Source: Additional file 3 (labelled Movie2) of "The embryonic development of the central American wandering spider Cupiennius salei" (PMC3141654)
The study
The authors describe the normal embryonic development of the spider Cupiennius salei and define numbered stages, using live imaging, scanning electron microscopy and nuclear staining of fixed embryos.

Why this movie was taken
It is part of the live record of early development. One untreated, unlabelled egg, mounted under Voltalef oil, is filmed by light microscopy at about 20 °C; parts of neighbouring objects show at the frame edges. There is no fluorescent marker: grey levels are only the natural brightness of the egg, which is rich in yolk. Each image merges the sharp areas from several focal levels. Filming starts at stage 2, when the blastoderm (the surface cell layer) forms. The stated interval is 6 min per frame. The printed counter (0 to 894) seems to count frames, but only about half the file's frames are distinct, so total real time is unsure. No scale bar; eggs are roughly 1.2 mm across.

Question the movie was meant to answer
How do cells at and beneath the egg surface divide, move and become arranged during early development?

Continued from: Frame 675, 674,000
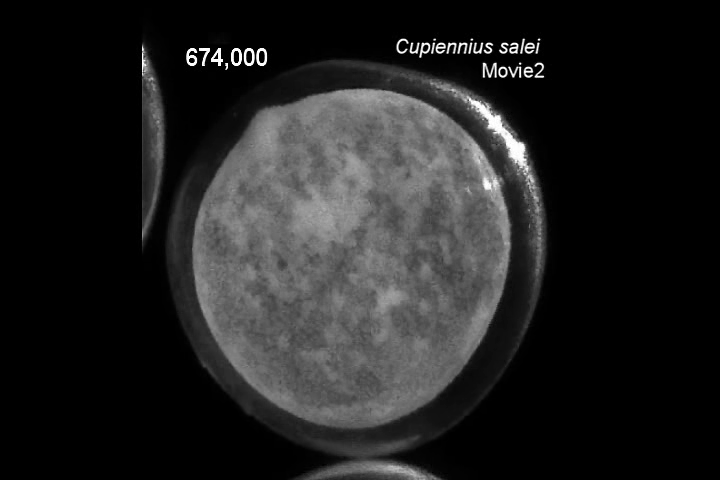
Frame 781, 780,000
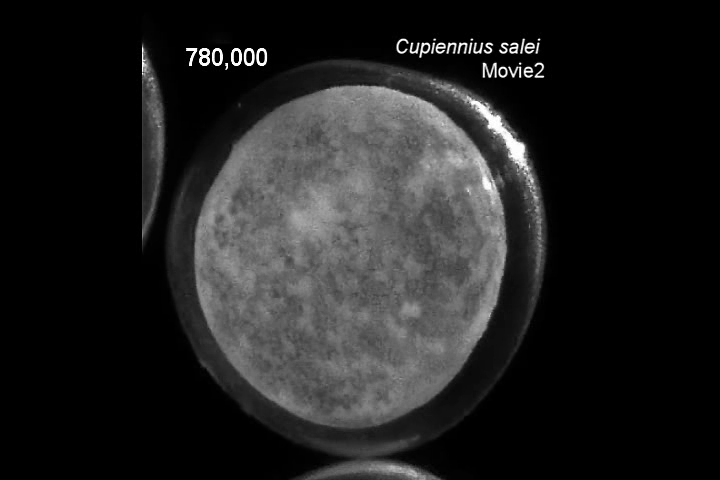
The embryo spreads cells outward from the old thickening site while its cumulus bump fades. The surface around that site moves away from it by about 35–50 µm over a nominal 11 hours. Cells that had converged there are thus probably dispersing, possibly carried on a deeper layer that is itself spreading; the egg's own slight reshaping is too small to explain it.

The bump stays near full height for about three nominal hours, loses half of it by about the fifth or sixth, and by the end leaves only a slight shoulder, perhaps 160 µm further down the left rim. In other spiders the cumulus cells disperse after reaching the germ-disc edge and the dorsal field opens there. Either that or continued migration toward the far side would fit, since no individual cell can be followed.

The patch at the old site contracts to a smaller bright core, about 145 µm across. On its right, the darker area at first deepens close to the patch, then retreats toward the right side as paler, fine-grained material takes over, and a pale area grows near the upper right rim. The spot below the centre stretches, then becomes compact again further right. The embryo narrows by about 2% but becomes slightly taller.

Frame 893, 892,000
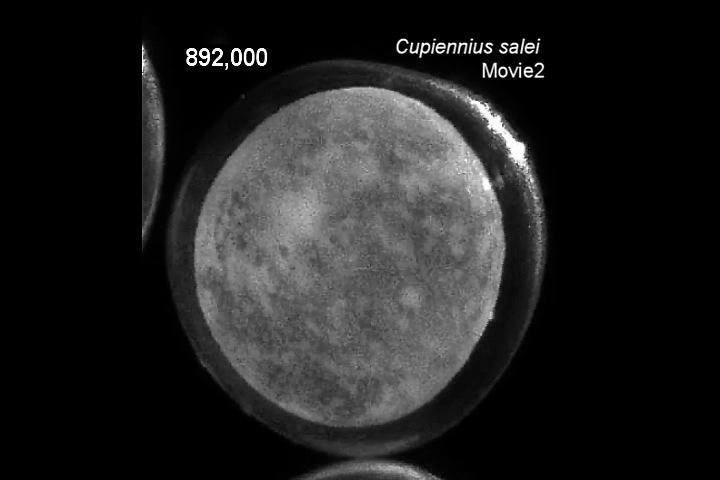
The embryo keeps its remaining thickening while the outward spread around it comes to a halt. Over a nominal 11 hours the surface around the old site shows no net movement toward or away from it, unlike in the hours before. The irregular patch there becomes slightly broader and rounder, about 155 µm across, and its bulk shifts about 30–50 µm toward the left rim, mostly in the second half, while its brightest point hardly moves. In other spiders the centre of the germ disc, where the primary thickening forms, becomes the tail end (PMC4982120). This patch may be that region, but no segments or clear disc edge confirm it.

The leftover shoulder on the left rim flattens and no new bump replaces it, so the cumulus has dispersed or left view. Pale clumps break up the darker area on the right, while gaps above the patch deepen briefly and then fill; cells are probably redistributing locally within or beneath the surface layer. The spot below the centre rounds up and creeps about 40 µm toward the egg's middle, perhaps as a small cell group. A tiny projection of unknown nature appears midway on the lower right rim and persists. The embryo's overall size stays steady.

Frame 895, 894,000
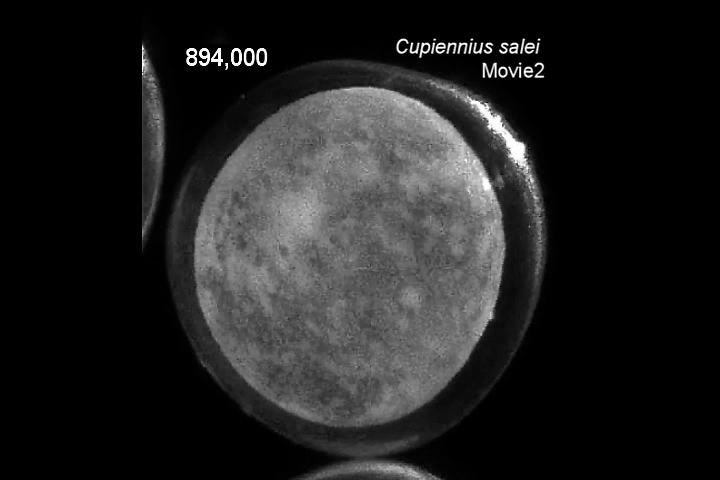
The embryo shows no visible change over this last step, nominally 12 minutes or less. The remaining thickening, the small compact spot below the centre and the pale clumps on the right all keep their place and outline, and the embryo keeps its size inside the envelope.

This fits the slow pace of the preceding hours: at the spot's recent average of about 40 µm in 11 nominal hours, it would move less than 1 µm here, too little to detect. Cells may still be dividing, rearranging or moving inward, but they are now too small and crowded for single nuclei to be made out without a label. The recording therefore ends with a persistent thickening in a cell-covered egg, but no recognisable segments or germ band.

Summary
The embryo turns a layer of large yolk-rich cells into a finer blastoderm with a local thickening, and then sends out a travelling cell mass. Times are nominal (counter × 6 min).

From the start, blastoderm cells about 50–80 µm across pave the visible face, and many come to show a central dark spot, probably the nucleus. Scattered cells round up, pinch and split in two throughout the early hours. During clock 4–62 (about 0.4–6 h) the embryo contracts from its fixed envelope, probably expelling fluid, and the surface drifts. By clock 82 it has lost about 8–9% of its width, and the drift has nearly stopped. Over clock 82–348 (8–35 h) further division leaves cells of about 40–50 µm. A pale patch gathers by clock 348, compacts by 460 and grows to about 210 µm by 564 (56 h), as the surrounding surface moves toward it. It is probably the primary thickening. Over clock 564–674 (56–67 h) a bright lobe leaves it and raises a bump on the nearby rim, most likely the cumulus. The bump fades by 780, while the surface spreads away from the old site. A reduced thickening remains at 894 (89 h), without a recognisable germ band.

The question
The movie answers much of this for surface cells. They divide in the plane of the layer: a cell narrows to a dumbbell and parts within about 12–24 nominal minutes, and both daughters stay side by side, first small and pale, then like their neighbours. Neighbours do not divide in step. Arrangement then becomes collective: the surface moves toward one site by about 20–40 µm during clock 348–460 and 45–65 µm during 460–564, a coherent lobe leaves (564–674), and the surface moves outward again by 35–50 µm (674–780).

Movement beneath the surface is seen only indirectly. The rim bump at 674 is the best evidence, because a travelling mass lifts the outline there. Cell internalization is inferred from the mound's opacity, which marks multilayered regions in other spiders (PMC4618530). The names "primary thickening" and "cumulus" rest on that comparison. Nuclei and membranes are unlabelled, and no cell can be followed into the mound.

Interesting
1. The embryo changes size in phases: rapid early narrowing, a slow decline, then a gain of about 2.5% in width during clock 268–348, just as the pale patch gathers. This could mean fluid regulation or cortical relaxation. The width changes are fairly certain; volume is not, because depth is unseen. Side-view imaging, a tracer in the space under the envelope and actomyosin inhibition would test it.

2. Surface convergence reaches far from the mound: during clock 460–564 the surface more than 300 µm away still moves about 45 µm toward it. The thickening may pull on the whole layer, or cells may migrate toward it. The movement is fairly certain as a pattern shift, its cause unknown. Membrane labelling with tracking, and cutting the layer between mound and distant cells, would separate the two.

3. A compact spot below the centre forms around clock 564, changes shape, moves right, then creeps toward the middle by 892. It could be a second small cell group. Its movement is moderately certain; its identity is unknown. Nuclear staining, live nuclear labelling or ablation would help.

